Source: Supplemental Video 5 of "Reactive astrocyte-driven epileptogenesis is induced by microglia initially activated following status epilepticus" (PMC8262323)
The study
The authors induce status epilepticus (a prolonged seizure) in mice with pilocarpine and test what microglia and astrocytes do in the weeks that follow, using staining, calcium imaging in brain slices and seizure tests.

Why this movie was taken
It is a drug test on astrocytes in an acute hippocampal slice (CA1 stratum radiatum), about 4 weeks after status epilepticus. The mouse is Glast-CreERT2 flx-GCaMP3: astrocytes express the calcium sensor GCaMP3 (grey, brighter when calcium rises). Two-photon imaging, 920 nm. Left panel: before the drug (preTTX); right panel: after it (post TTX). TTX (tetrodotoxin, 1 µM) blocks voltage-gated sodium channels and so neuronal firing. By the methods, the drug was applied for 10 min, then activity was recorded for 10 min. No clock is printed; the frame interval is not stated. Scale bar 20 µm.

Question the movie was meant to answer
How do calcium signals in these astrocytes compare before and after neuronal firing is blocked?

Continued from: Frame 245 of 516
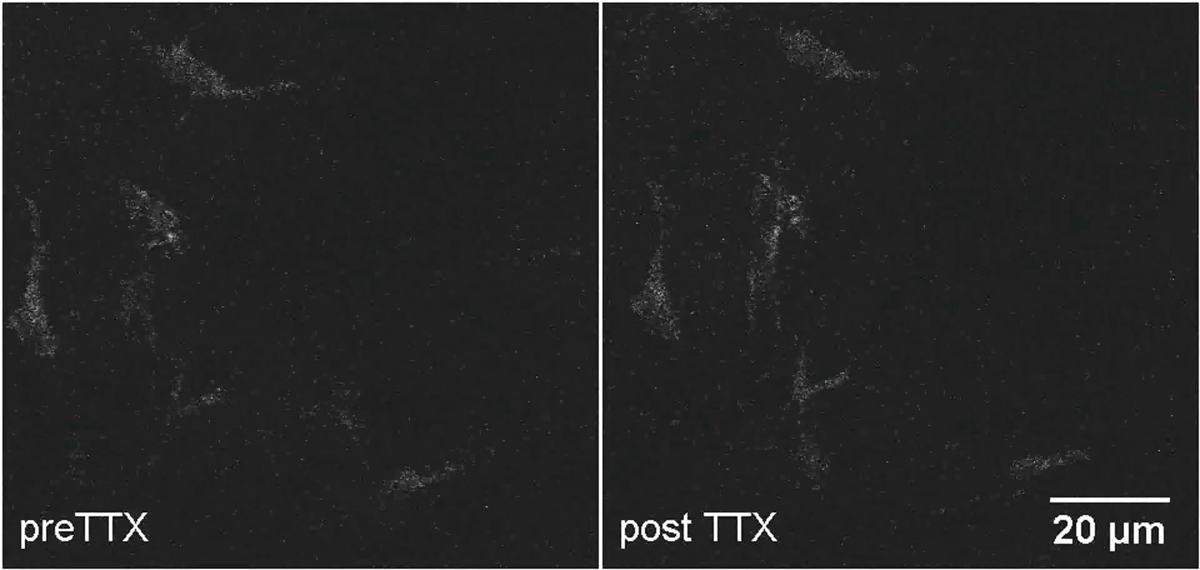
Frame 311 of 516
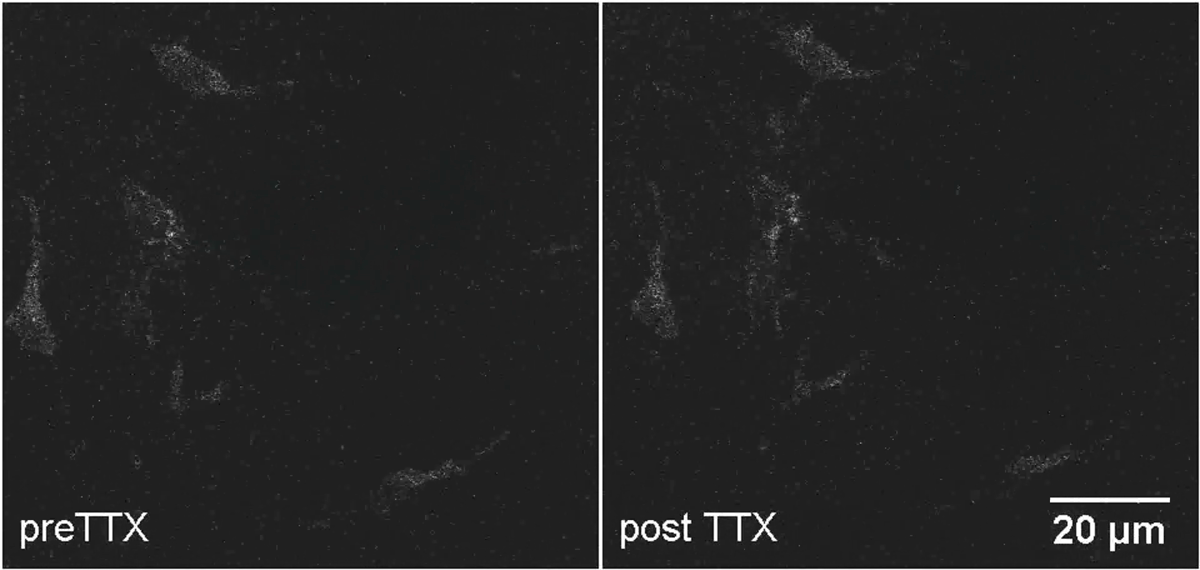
After TTX, three astrocytes signal in succession, strengthening the case that sizeable calcium rises do not require neuronal firing. The lowest cell goes first: its soma and an otherwise hidden process brighten within a few frames to well over three times rest. As it fades, the left-edge cell brightens along its far process and fine branches, then dims; its soma changes little. About a dozen frames later the top soma rises to twice its resting brightness, less than in its earlier transient, while the V-shaped cell and branches above it also brighten. The cells peak one after another, which argues against drift. The close sequence could reflect a shared transmitter or ATP signal, or chance.

Before TTX, the left-edge cell's far process also lights up transiently, to about four times its resting level, and the stretch nearer the soma follows weakly. Its recurrence in both conditions suggests a favoured release or entry site within that branch, perhaps rich in receptors or near stores. The lowest cell's distal process also becomes clearer and stays visible, possibly through focus.

After TTX, a far-right process flares, and patches recur right of and above the central cell, supporting persistent microdomains.

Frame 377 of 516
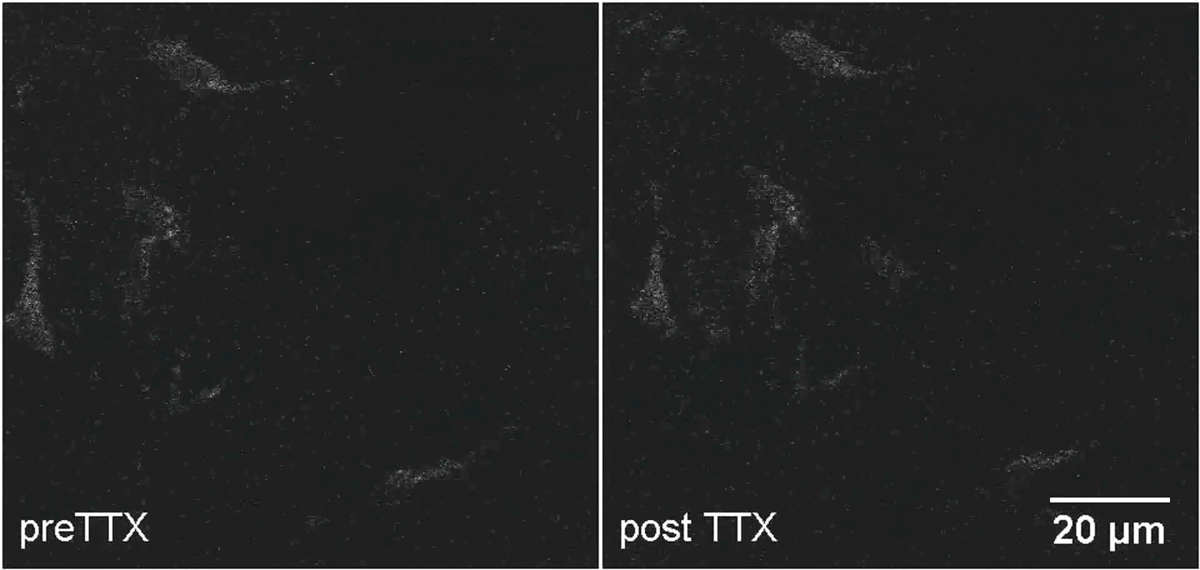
After TTX, calcium activity returns to fine processes: no soma shows a convincing transient, while small domains switch on and off around largely steady cells. The central astrocyte's upper-left branches extend the signal diagonally early on, then lose it. The patch right of this cell first lengthens, fades, reappears as a thin streak and ends broader and more feathery. Another patch beside the left-edge soma appears early and again at the end. Reuse of these sites supports microdomains that reload and fire without neuronal spikes, through local store release or calcium entry; spontaneous vesicle release could still trigger them.

Before TTX, signals are similarly local but some are stronger. A process on one side of the lowest cell and a patch around it light first, then the central cell's upper-left part brightens for about ten frames. As this peaks, a process at the far right flares to about three times rest. Later the left-edge cell's far process lights again, with little change near its soma, so this branch can signal without recruiting the whole cell. The central cell's upper-left branches are thus active in both conditions, suggesting a favoured site. Similar local activity on both sides does not establish equal rates.

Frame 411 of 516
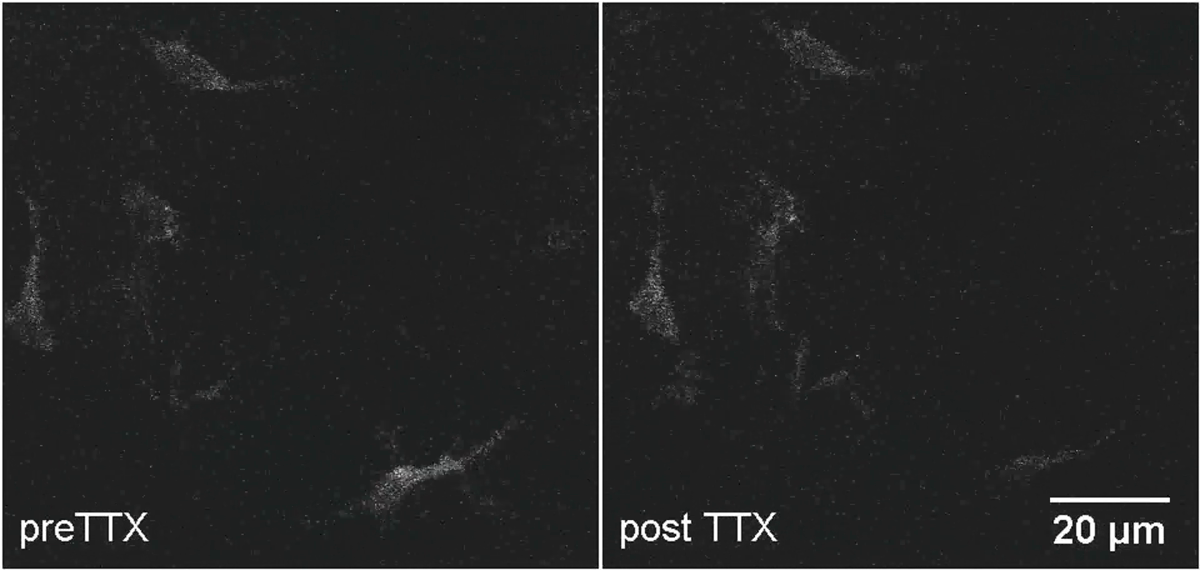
Before TTX, the lowest astrocyte begins a large calcium rise that appears first in its fine branches. Faint patches light up above and below its soma about four frames before it, while the soma is still near baseline; the soma, its main process and the thin distal process then brighten abruptly, the soma to more than four times rest. Neighbouring somata hold steady, arguing against drift. This order would fit branch signals building until IP3-driven store release takes over the whole cell, though the branches may simply reach detectable calcium sooner. The broad soma seen now resembles this cell at the movie's start, which strengthens the reading that it was then clearing calcium. Earlier, the left-edge cell's far process lights up once more without its soma, and a patch between the lowest and V-shaped cells comes and goes.

After TTX, signals remain mostly local: the lowest cell's soma and thin process rise weakly for a few frames, the central cell's upper-left branches light and fade, the patch right of that cell persists, shrinks and disappears, and one emerges beneath the left-edge soma. Small signals thus continue without neuronal firing.

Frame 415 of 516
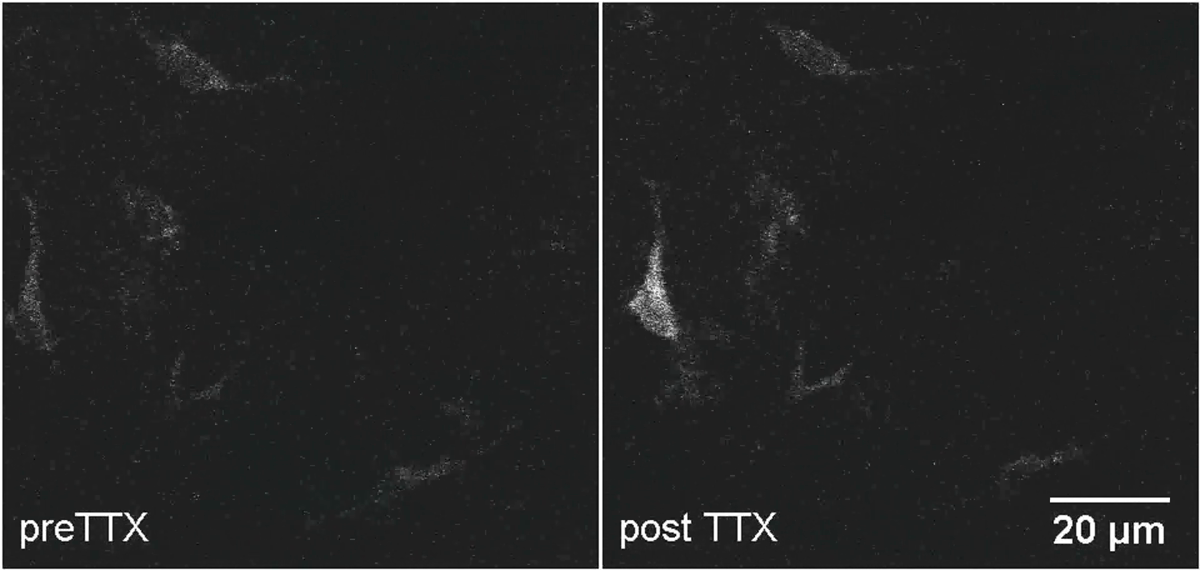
After TTX, the left-edge astrocyte launches its strongest somatic calcium rise from rest so far, showing that a large cell-body signal does not need neuronal firing if the block is complete. The soma and thick proximal process climb slowly, then steeply, to about four times rest, close to the level at which this soma began the recording; the decline seen then was therefore probably the end of a similar event. The other main somata do not brighten, but the V-shaped cell lights modestly at the same time, just after a faint branch beside it. The fine-branch patch beneath the left-edge soma was already lit, so it may have recruited IP3-driven store release. The far process, which led this cell's earlier event, brightens little now, suggesting that signals can enter the soma from different branches.

Before TTX, the lowest astrocyte clears its large rise. Its broad soma and distal process fade over a few frames, leaving a faint central stretch, much as at the movie's start; this favours calcium clearance over the focal drift suggested then. As the soma falls, a patch above its process brightens and then weakens, so a fine branch, probably of this cell, can signal out of step with it.

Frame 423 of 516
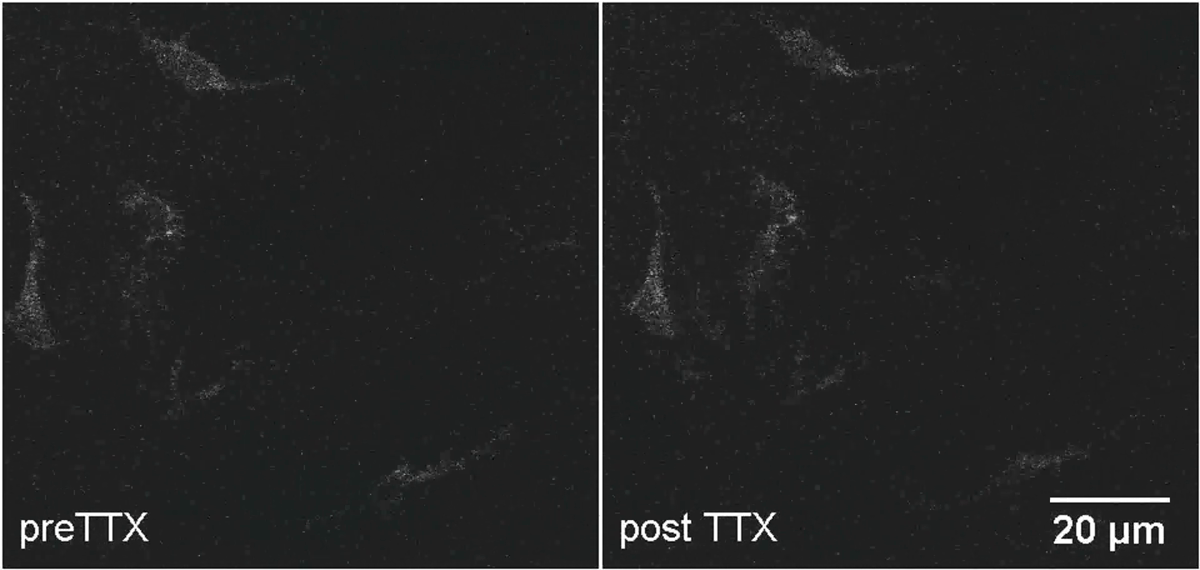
After TTX, the left-edge astrocyte completes its somatic calcium transient and clears it, again without neuronal firing if the block holds. The soma and thick process peak right after the last note, dim gradually, then fall faster to near their earlier level. Neighbouring cells change little, so calcium removal by store and membrane pumps explains this better than drift.

The branches follow a different course. The fine-branch patch beneath the soma, lit before the peak, is already weakening while the soma is still bright. A second patch beside the soma then becomes clearer and fades, and the far process fills modestly toward its tip before dimming. The last note's view that this process took little part needs softening: calcium probably spread outward into it, opposite to this cell's earlier inward event.

Before TTX, the patch above the lowest astrocyte disappears while its soma stays low, completing that cell's recovery. Its thin process toward the right comes and goes, and is clearer at the end, which could be local signalling or focus.

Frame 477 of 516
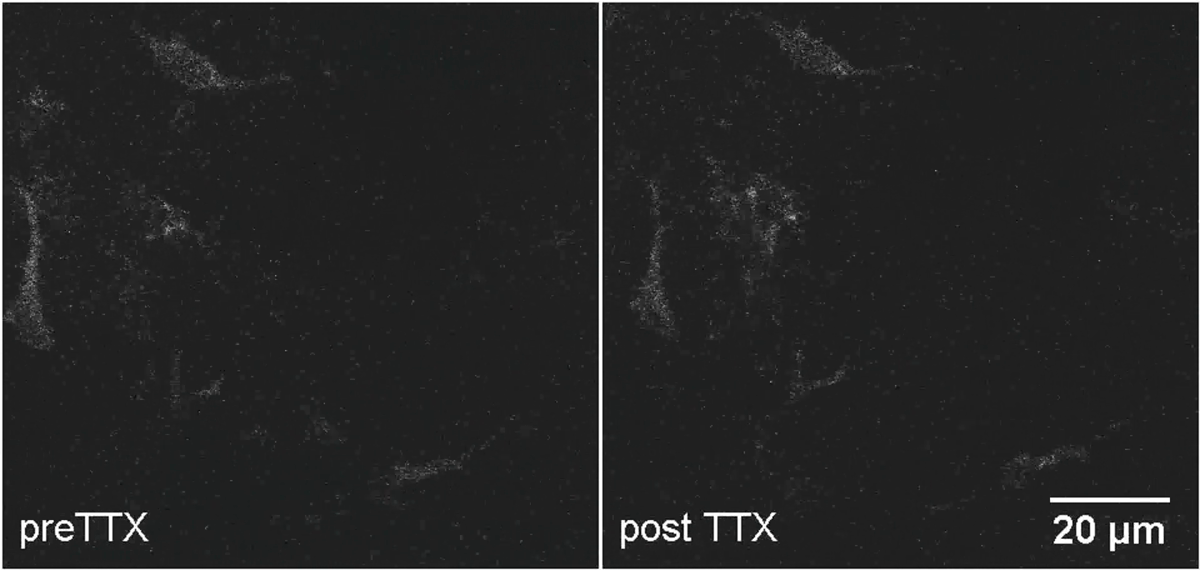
After TTX, the left-edge and central astrocytes again signal in sequence without neuronal firing, assuming the block is complete. The left-edge cell's far process and surrounding branches light up twice while its soma stays near baseline; as they fade, the central cell's upper-left branches brighten into a broad, spotted arbor. This order resembles an earlier pair of events, so coupling through gap junctions, ATP or a shared transmitter source is possible. However, two other left-edge events after TTX had no prompt central response, and the central branches have lit without one, so chance explains the pairs as well. The lowest astrocyte also rises weakly in soma and processes together, beginning with the left-edge signal. Before that, patches right of the central cell light up in overlapping succession, the later ones lower, then vanish, as if neighbouring fine branches were recruited in turn.

Before TTX, the same left-edge process brightens abruptly at the end, with haze around its tip and a separate patch beyond it that had flickered faintly earlier. This supports a favoured signalling site in both conditions. The central cell extends faint branches rightward while its upper-left part weakens, possibly a local shift in calcium or focus.

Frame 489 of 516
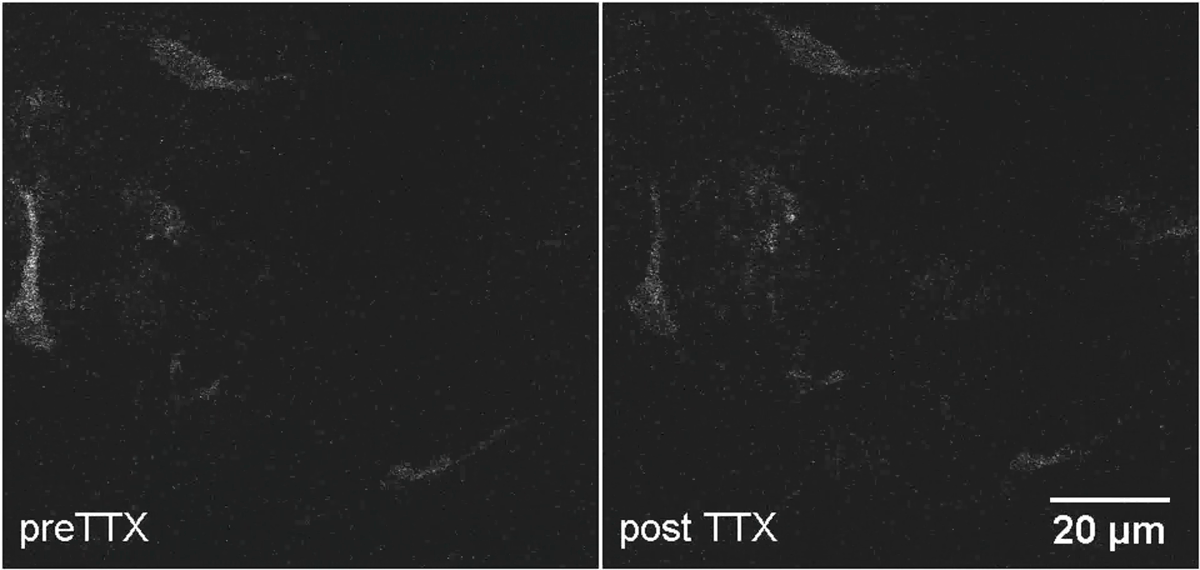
Before TTX, the left-edge astrocyte sends a calcium rise inward from its far process, as it did earlier after TTX. The brightening seen at the last note first subsides, having reached the near stretch of the process but not the soma. The far process then lights up abruptly while the soma is still near baseline, and the brightness fills the whole process and reaches the soma within two or three frames, faster and more strongly than in the inward event after TTX. Neighbouring somata do not brighten, so drift is unlikely. The first rise probably stayed below the level needed to recruit the soma, while the second drew in IP3-driven store release along the process. The same route in both conditions suggests that this cell's own layout of receptors and stores shapes it, with or without neuronal firing.

After TTX, the central cell's broad arbor keeps brightening to a peak several frames into the interval, then loses its upper-left branches, consistent with calcium clearance. A branched process at the far right, active earlier, brightens and then weakens, and a diffuse patch right of the central cell returns late. Firing-independent microdomains therefore continue.

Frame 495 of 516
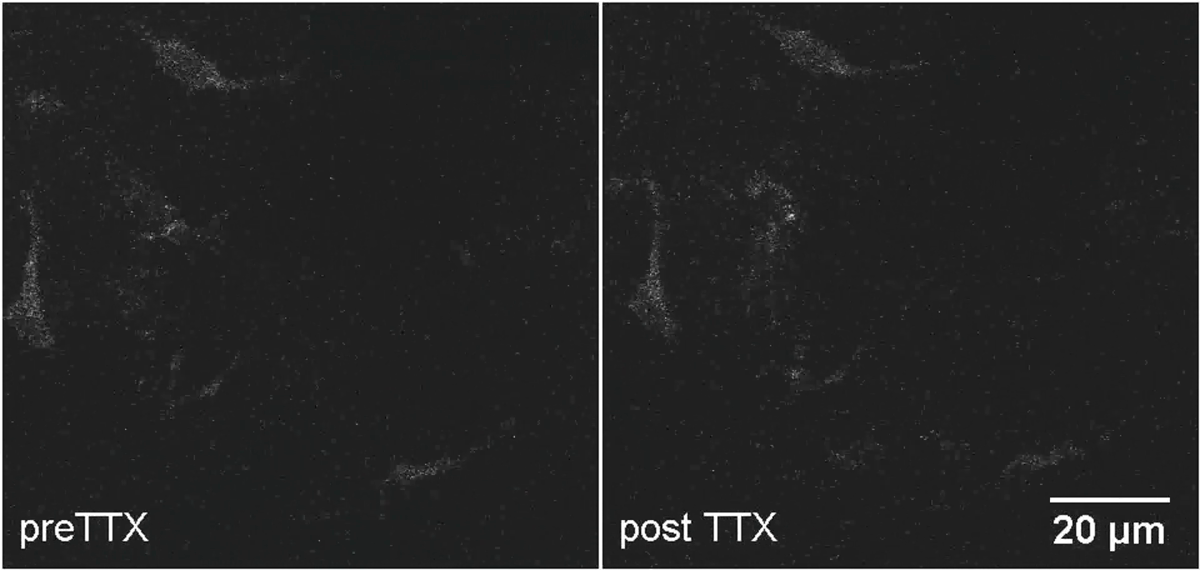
Before TTX, the left-edge astrocyte completes its inward calcium wave and begins clearing it. The far process dims first while the soma brightens for another frame or two; then the soma and proximal process fall more gradually. This order strengthens the reading of a signal travelling from branch to soma, with pumps probably emptying the thin process sooner.

As that cell declines, the central astrocyte's upper-left branches fill in faintly, its lower edge brightens and a faint branch extends rightward, before the upper-left part weakens again. The left-edge-then-central order seen twice after TTX thus has a weak counterpart here. It adds little to the case for coupling, because this central rise is barely above flicker, most earlier left-edge signals before TTX drew no clear central response, and the central cell is often active by itself.

After TTX, the far-right process and the patch right of the central cell fade. Faint branches light at the tip of the left-edge cell's far process without a matching soma rise, and a patch emerges below the V-shaped cell, so firing-independent microdomains continue.

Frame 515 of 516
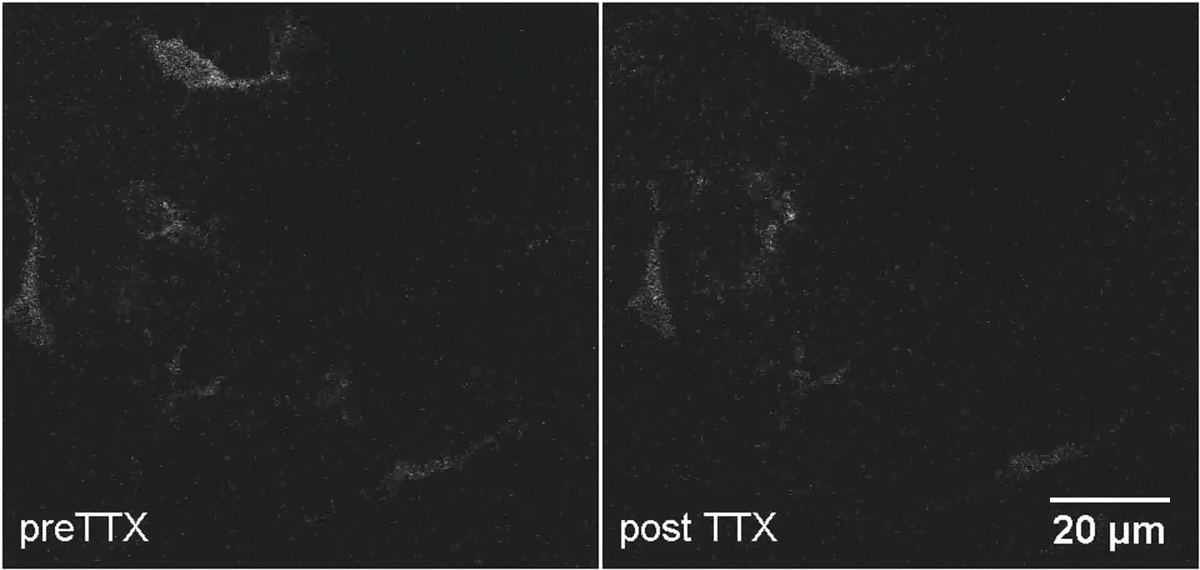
Before TTX, the top astrocyte ends the movie in a second large calcium rise, this time with a visible route. Its process brightens first, strongest toward the far end, and branches beyond the tip follow; the soma becomes brightest only by the current frame, when a thin branch beneath it also shows. The other somata do not brighten, so a branch signal probably recruited IP3-driven store release toward the cell body. The patch between this cell and the left-edge cell disappears, and another appears right of the V-shaped cell.

After TTX, the left-edge cell's tip signal, which looked confined at the last note, fills its far process and then fades, with little somatic rise. The central cell's lower branches then extend, and a patch emerges between the two cells.

Overall, local and whole-cell signals, often at the same sites, persist without neuronal firing if the block is complete. This supports glial release or action-potential-independent transmitter as drivers, but viewing alone cannot establish equal rates or sizes.

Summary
Astrocytes raise calcium by releasing it from the endoplasmic reticulum (often through Gq receptors and IP3) or admitting it across the membrane, then pump it away. Here, a few weeks after status epilepticus, most somata rest near baseline while small patches of fine processes switch on and off, in both conditions. Times are frame numbers because no clock is shown.

Before TTX, the lowest cell was already clearing a rise at frame 1. The top astrocyte had whole-cell rises at about 93–110 and from 504 to the end. The lowest cell rose again at 404–415, and the left-edge cell carried an inward wave to its soma at 486–494.

After TTX, the left-edge cell began high and cleared by about 40, while the top soma rose and fell at 6–28. The left-edge cell signalled inward at 135–151, and the top cell fired its largest transient at 208–236. The lowest, left-edge and top cells then signalled in that order at 258–292. The left-edge soma rose strongly at 413–422. The top cell (near 112 and 155) and lowest cell (near 387 and 462) also had smaller rises. Branch patches continued to the end.

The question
The movie answers for this slice. Calcium signals clearly persist after TTX, as branch patches and as whole-cell rises. The top cell's largest transient was greater and longer after TTX (about 4.6 times rest, 16 frames at half height) than its first before it (3.1 times, 11 frames). Across comparable tissue, signals filled about 2.8% of area and time after TTX and 1.5% before, so there was no sign of a fall. Single recordings with slightly different fields cannot show a true increase. If the block is complete, these signals do not require neuronal firing; they could arise within glia or from spontaneous vesicle release, which TTX spares. In kindled rats, slow somatic transients of hippocampal astrocytes also resisted TTX and depended on P2Y1 receptors, whereas TTX abolished them in controls [PMC6277884]. This movie has no healthy control, proof of block or washout, so a link to status epilepticus is untested here.

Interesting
1. The left-edge cell reuses its far process in both conditions (peaks near 255, 351, 389, 476 and 488 before; 144, 270, 468 and 500 after), sometimes leading the soma, whereas at 413–422 the soma peaked before that process filled. Branches may hold favoured initiation sites, with store release recruiting the soma; process-to-soma propagation is known in hippocampal astrocytes in vivo [PMC11089000]. The study's IP3R2-knockout slice and its slice after CPA, which empties stores, showed no comparably large rises, which fits store release, though each is one recording. Confidence is high for reuse, moderate for mechanism. Test with faster volumetric imaging and calcium-free solution.

2. The central cell's branches brightened after the left-edge cell's twice following TTX (167–182 and 476–487). Other left-edge events had no central response, and randomly shifted event times give as many pairs about 40% of the time. Coupling is therefore possible but unsupported. Test by blocking connexins or P2Y receptors, or uncaging IP3 in one cell.

3. Patches right of the central cell recur without a somatic rise, and some lit in overlapping succession (423–477). They may be semi-autonomous microdomains. Confidence is moderate; their parent cells are unknown. Test with sparse labelling, membrane-tethered GCaMP and blockers of vesicle release.

